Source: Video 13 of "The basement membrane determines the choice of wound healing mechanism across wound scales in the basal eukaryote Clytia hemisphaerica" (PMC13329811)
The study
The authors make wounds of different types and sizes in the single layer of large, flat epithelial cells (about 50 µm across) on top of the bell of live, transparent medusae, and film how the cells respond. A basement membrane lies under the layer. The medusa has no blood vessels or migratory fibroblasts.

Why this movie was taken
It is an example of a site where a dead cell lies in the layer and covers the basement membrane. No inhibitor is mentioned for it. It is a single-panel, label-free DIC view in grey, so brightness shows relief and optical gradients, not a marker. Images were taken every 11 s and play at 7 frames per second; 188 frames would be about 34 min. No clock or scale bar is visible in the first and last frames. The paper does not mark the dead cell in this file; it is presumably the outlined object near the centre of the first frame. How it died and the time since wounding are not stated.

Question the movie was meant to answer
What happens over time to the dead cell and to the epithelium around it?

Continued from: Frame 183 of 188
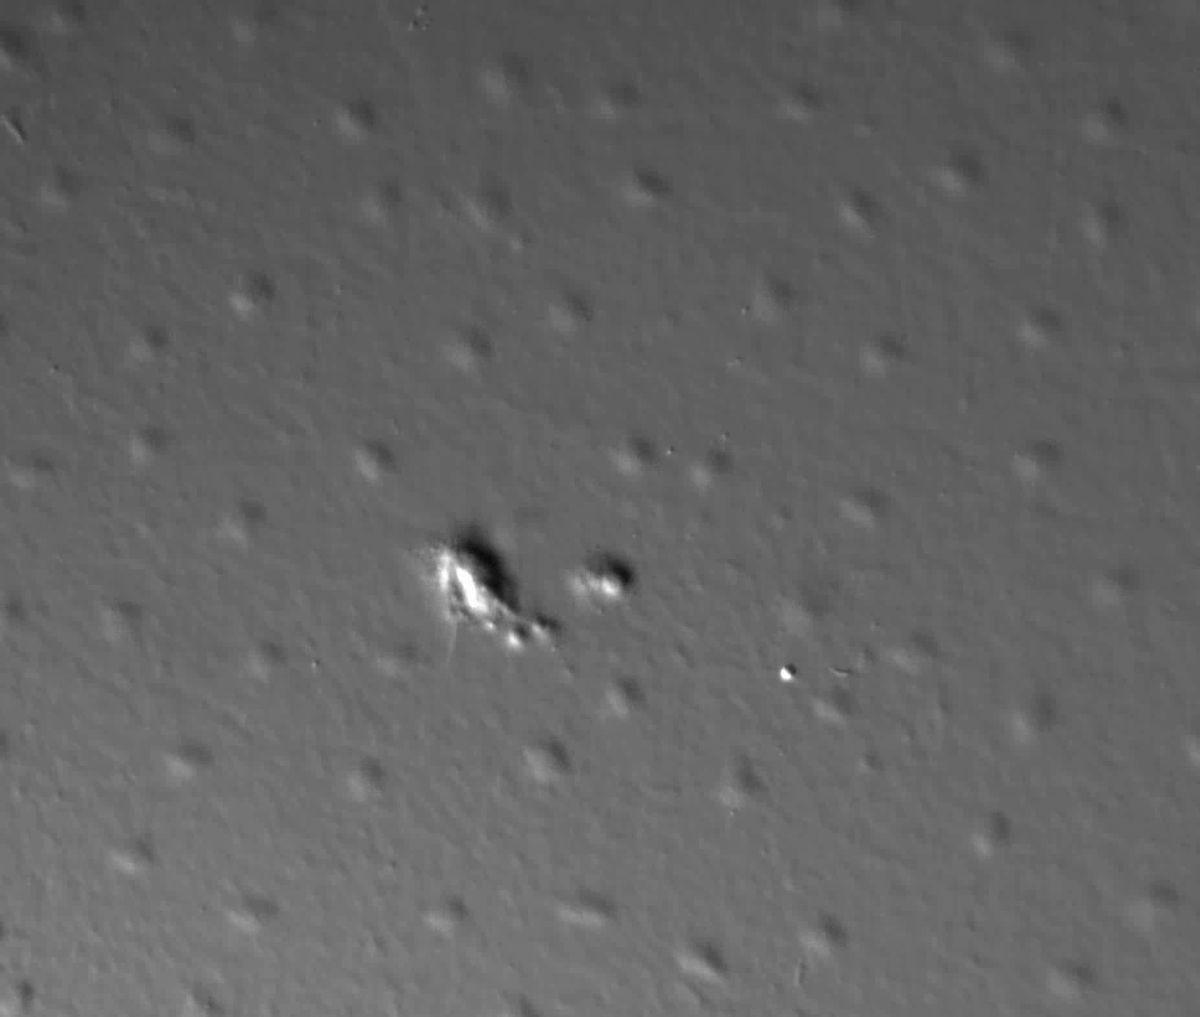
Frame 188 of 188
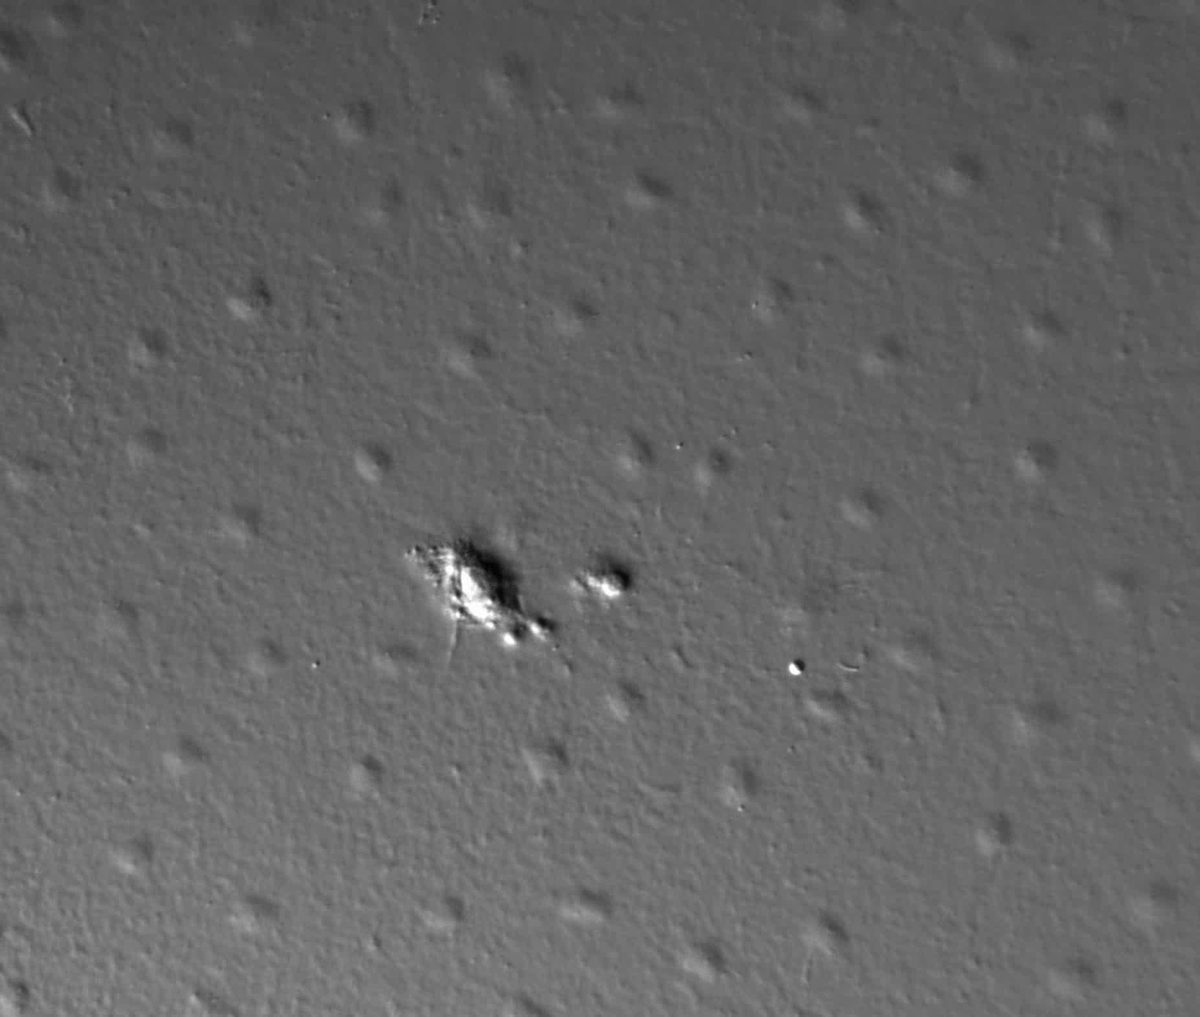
The movie ends with the dead cell's remains still on the epithelium, in essentially the same arrangement over this last nominal 55 s. The main clump's ragged end and coarse grain reappear in a single step, as texture sharpens across the whole layer, then hold steady. That is recovered focus, not fresh fragmentation, and it confirms that the smoother shape in the last note was blur. Nearby nuclei show no resolvable approach.

One thin line still leaves the clump, and a fainter one is now clearer beyond its beaded tail. They could be neighbours' borders meeting beneath the debris, but folds or tethers would look similar. The bead again shifts relative to the tissue, which fits coverslip material.

Overall, the corpse's footprint shrank to about a third early, without a visible gap or lamellipodium, and the neighbours' nuclei drew together around it, at first as the shrinkage finished and again later. The neighbours therefore probably closed in beneath it, with contraction the likelier means, while it crumpled. The loosened debris then spread until its outline was nearly three times its smallest size, almost as large as the original cell. Corpse removal remains incomplete, and the seal itself is never seen.

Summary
A sheet one cell thick covers the Clytia bell, and it must stay sealed when a cell dies in it. Times are nominal, because the field jumps several times. At the start a dead cell fills about one cell's place, with no visible gap around it. Over the first 4 to 5 minutes its footprint shrinks to about a third, its corners draw in and its remains gather into a compact mound. Roughly the first half of this loss comes without a consistent shift of nearby nuclei; from about 2 to 6 minutes nuclei facing each other across the site draw together, while the layer elsewhere does not. The mound then stays nearly round until about 10 minutes, with lines radiating from it. From about 10 minutes it grows a spur, then a stalked bead, which separates near 17 minutes, probably because it stuck to the coverslip. The remains spread and, by about 26 minutes, part into two pieces with smooth surface between them. Nearby nuclei resume their slow approach from about 12 to 33 minutes; the closest facing pairs end a quarter to a third nearer each other. At 34 minutes debris still lies on the layer, its outline nearly three times its minimum and almost as large as the original cell.

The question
The movie answers this partly. The dead cell contracts or is squeezed into a mound (frames 1–26), then loosens, loses a bead, splits and spreads (56–179), but its remains are not cleared (188). The epithelium takes over the place it held without a visible gap or resolved lamellipodium. Neighbours draw together around it (12–34, then 67–179), and the radial lines (42–67) resemble those in the study's purse-string movie, so contraction of the neighbours is the most likely driver, with the corpse's own collapse contributing. Smooth surface between the pieces (155, 188) suggests that neighbours closed beneath the corpse and lifted it off the matrix. DIC cannot show the seal, the matrix or actomyosin, so neither closure nor its mechanism is demonstrated. Thin lamellipodia hidden under the corpse cannot be excluded.

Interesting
1. Nuclei across the site keep drawing slightly closer just after the corpse stops shrinking, pause, and approach again as the debris breaks up. Collapse of the corpse alone does not explain this. I am fairly sure of the convergence, which is absent at other places in the field, and less sure of its cause. If neighbours contract, blebbistatin should reduce both the early shrinkage and the nuclear approach; an actin or myosin reporter would show where.

2. The remains stay with the nuclei while coverslip material creeps past, yet the main clump later swings away while the small lobe hardly moves. The clump goes against the sideways creep of the coverslip, so drag is unlikely to move it. Parts of the corpse may keep different attachments to living cells; sticky mucus is an alternative. Gentle flow, with junction and matrix staining, would separate these.

3. Lines radiate from the corpse, some fading and others appearing, and one persists at the end. They could be neighbours' borders meeting in a rosette, as after purse-string closure in this animal (PMC5735930), or contraction folds or tethers. My confidence in any one is low. A membrane dye would identify them, and laser cutting would test for tension.

